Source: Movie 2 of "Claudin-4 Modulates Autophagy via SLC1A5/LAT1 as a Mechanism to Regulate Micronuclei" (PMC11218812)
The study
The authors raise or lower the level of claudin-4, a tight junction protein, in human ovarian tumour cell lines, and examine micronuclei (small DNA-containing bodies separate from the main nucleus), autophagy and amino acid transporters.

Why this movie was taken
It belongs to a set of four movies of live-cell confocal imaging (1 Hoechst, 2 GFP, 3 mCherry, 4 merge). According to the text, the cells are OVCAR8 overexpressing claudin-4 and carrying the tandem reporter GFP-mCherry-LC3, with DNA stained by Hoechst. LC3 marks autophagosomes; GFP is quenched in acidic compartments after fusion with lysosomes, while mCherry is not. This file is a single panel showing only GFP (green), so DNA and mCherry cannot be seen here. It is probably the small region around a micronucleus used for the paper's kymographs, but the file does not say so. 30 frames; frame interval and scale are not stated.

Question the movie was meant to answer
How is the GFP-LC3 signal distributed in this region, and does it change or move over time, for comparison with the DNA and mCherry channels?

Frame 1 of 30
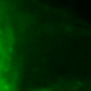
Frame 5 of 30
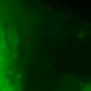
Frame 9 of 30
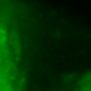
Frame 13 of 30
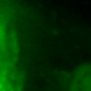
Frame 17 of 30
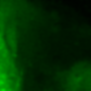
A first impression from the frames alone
A DNA body with concentrated mCherry-LC3 is a GFP shadow, and could be an engulfed fragment rather than the cell's own micronucleus. GFP shows only a dark patch here (clearest around 20-28), with no ring or dot at any frame. The notes report Hoechst and concentrated mCherry-LC3 at the same place throughout. Acid quenching fits, and would mean LC3 capture happened before filming. The cell around it expresses little reporter while its neighbours express much more. A DNA-containing fragment shed by a bright neighbour, engulfed and acidified, would therefore give the same GFP-dark, mCherry-bright, Hoechst-positive picture. Lysosomes filled with degradation-resistant mCherry lying beside the DNA are a third reading. The background considers only micronuclei and autophagy.

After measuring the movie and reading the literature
Red, green-free DNA body; its source is unresolved
In the one field filmed, one 5.6-micrometre DNA-stained body beside a tumour cell's nucleus is full of red reporter and shows no green, as lysosome-like contents would, but the movie cannot show whether it is the cell's own micronucleus or a swallowed piece of another cell.

What would settle this is missing: no bafilomycin, lysosome marker, lamin stain, z-stack or mixed culture exists for this body. It is one body in one field, so nothing below extends to other micronuclei.

Autophagy of micronuclei is usually argued from LC3 on stray DNA. With the tandem reporter, red without green means that LC3 has probably reached a lysosome. The first reader saw only a dark patch in GFP.

What is seen: a round Hoechst body of about 5.6 um coincides with strong mCherry in 30 of 30 frames. Its core GFP is below the surround in 30 of 30, and below a tenth of what its neighbours' GFP/mCherry ratio predicts in 30 of 30. The detector that finds 344 green spots elsewhere finds none on the body and one just outside it, in frame 2. Leakage between channels is largely excluded.

What went against the first wording: the shadow is no darker than ordinary positions in frame 1 and becomes reliable only from frame 8. Its floor equals GFP over the nucleus, so darkness alone means exclusion. It deepens as body Hoechst rises, and that rise follows nuclear Hoechst and edge haze. Focus drift is therefore likelier than capture, although mCherry does not rise in step.

Lysosomal contents are the best inference, about 80%; acid quenching and digestion of GFP cannot be separated.

Origin is untested. An own micronucleus taken up by autophagy is my first choice (45%). An engulfed fragment (25%) fits the size, filled interior and dim Hoechst. Typical neighbour mCherry is 9-16 times too weak, but the brightest off-body region is only 1.6-3.9 times weaker, so a donor is not excluded. Lysosomal material lying over the DNA (20%) fits the off-centre red and its poor correlation with Hoechst; docking of puncta is not shown. Red is filled in 30 of 30 frames, where most simulated shells would look hollow, so an enclosing membrane is not resolved. That limits 'appearing to enclose'; it does not refute it.

The source paper already plots the dark GFP streak in its Fig. 2G kymograph without remark in the passages read, and leaves GFP out of Fig. 2H. DNA, LC3 and Lysotracker-positive micronuclei are known (PMC10112964), and acidified LC3-positive corpse vacuoles too (PMC7822940). What remains is a fair, untested caution about one body.

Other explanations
(1) Engulfed fragment of a bright neighbour, about 25%. Uptake was filmed in 0 of 1 bodies. FOR: size; filled red; weak host reporter; Hoechst far below the nucleus; in Fig. 2F (OVCAR3, fixed) bright DNA bodies with mCherry around them look corpse-like (my reading of the image). AGAINST: typical diffuse mCherry is 15 (band) and 9 (rounded cell), 9-16x below the body, and the host makes its own mCherry puncta (54 detections, 9% with GFP contrast above 5). LIMIT ON THAT OBJECTION: the brightest smoothed off-body mCherry reaches 64, and the body exceeds three times the brightest off-body region in only 15 of 30 frames (fold 1.6-3.9); a brighter or off-field donor, or slow accumulation, is not excluded.

(2) Lysosomal material over or against a micronucleus, about 20%. FOR: bright mCherry is off-centre; within-body Hoechst-mCherry correlation is only -0.10 to 0.27; time courses differ. AGAINST: mCherry covers the whole disc. Separate puncta mostly stay 11-17 px from the centre up to frame 21, closer only in frames 6 and 17 (8.2, 5.6 px), so docking is not shown.

(3) Hoechst trapping or autofluorescence with little DNA, about 10%. FOR: Hoechst rises 3-4x. AGAINST: small mCherry puncta carry almost none, and the rise tracks nuclear Hoechst.

(4) Bleed-through: Hoechst into mCherry excluded; mCherry into Hoechst unlikely.

(5) Shadow growth from focus drift, about 65%. AGAINST: mCherry does not rise in step (H-R rho 0.21), and the nucleus brightens much less than the body.

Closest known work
Nearest opened, apart from the source: PMC10112964 (passages): mouse fibroblast micronuclei with DNA, GFP-LC3 and Lysotracker, called autolysosomal. Same idea with an acid dye; here a tandem reporter in a live ovarian cancer cell, without an acid dye.
PMC11218812 (source, passages): same object; own-micronucleus reading; GFP trough in Fig. 2G.
PMC7822940 (passages): entotic vacuoles acidify and recruit LC3 when the inner cell dies; precedent for rival 1, but whole inner cells and keima.
PMC3967805 (passages): LC3 and LAMP1 adjacent to micronuclei in fixed HeLa and lens cells; precedent for rival 2.
PMC11933925 (passages): autophagy-linked secretion of micronuclei, transfer to microglia proposed.
PMC11705808 (passages): same group's later paper; cites the result, no new test in those passages.
PMC5596573 (passages, little relevant): sunitinib, LC3, micronuclei.
Search results only, not opened: PMC13193222, PMC6695441, PMC3344932, PMC2360754. Rello-Varona 2012 seen only as a citation.
LEFT AS NEW: only the untested suggestion that this particular body could come from another cell, and the measurement that its mCherry is filled rather than a resolved rim.

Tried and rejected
GFP dot or ring on the body: none by the spot detector (one spot just outside, frame 2) though 344 spots are found in the field. Thin mCherry rim: 0 of 30 frames, with simulated shell and ball as control; a polar slice or thick cap is not excluded. Quenching during filming: not supported, since the core GFP/mCherry ratio is already below one tenth of the neighbour value in all frames. Docking of puncta: my first impression of close puncta in frames 9-19 did not hold; most are 11-17 px from the centre. Strong anti-donor argument (9-16x): weakened, since the brightest off-body region is only 1.6-3.9x below the body. Bulk mCherry bleaching: no steady loss in frame mean or band median. Bleed-through tested both ways. A check failed on greyscale frames and was redone in a check.

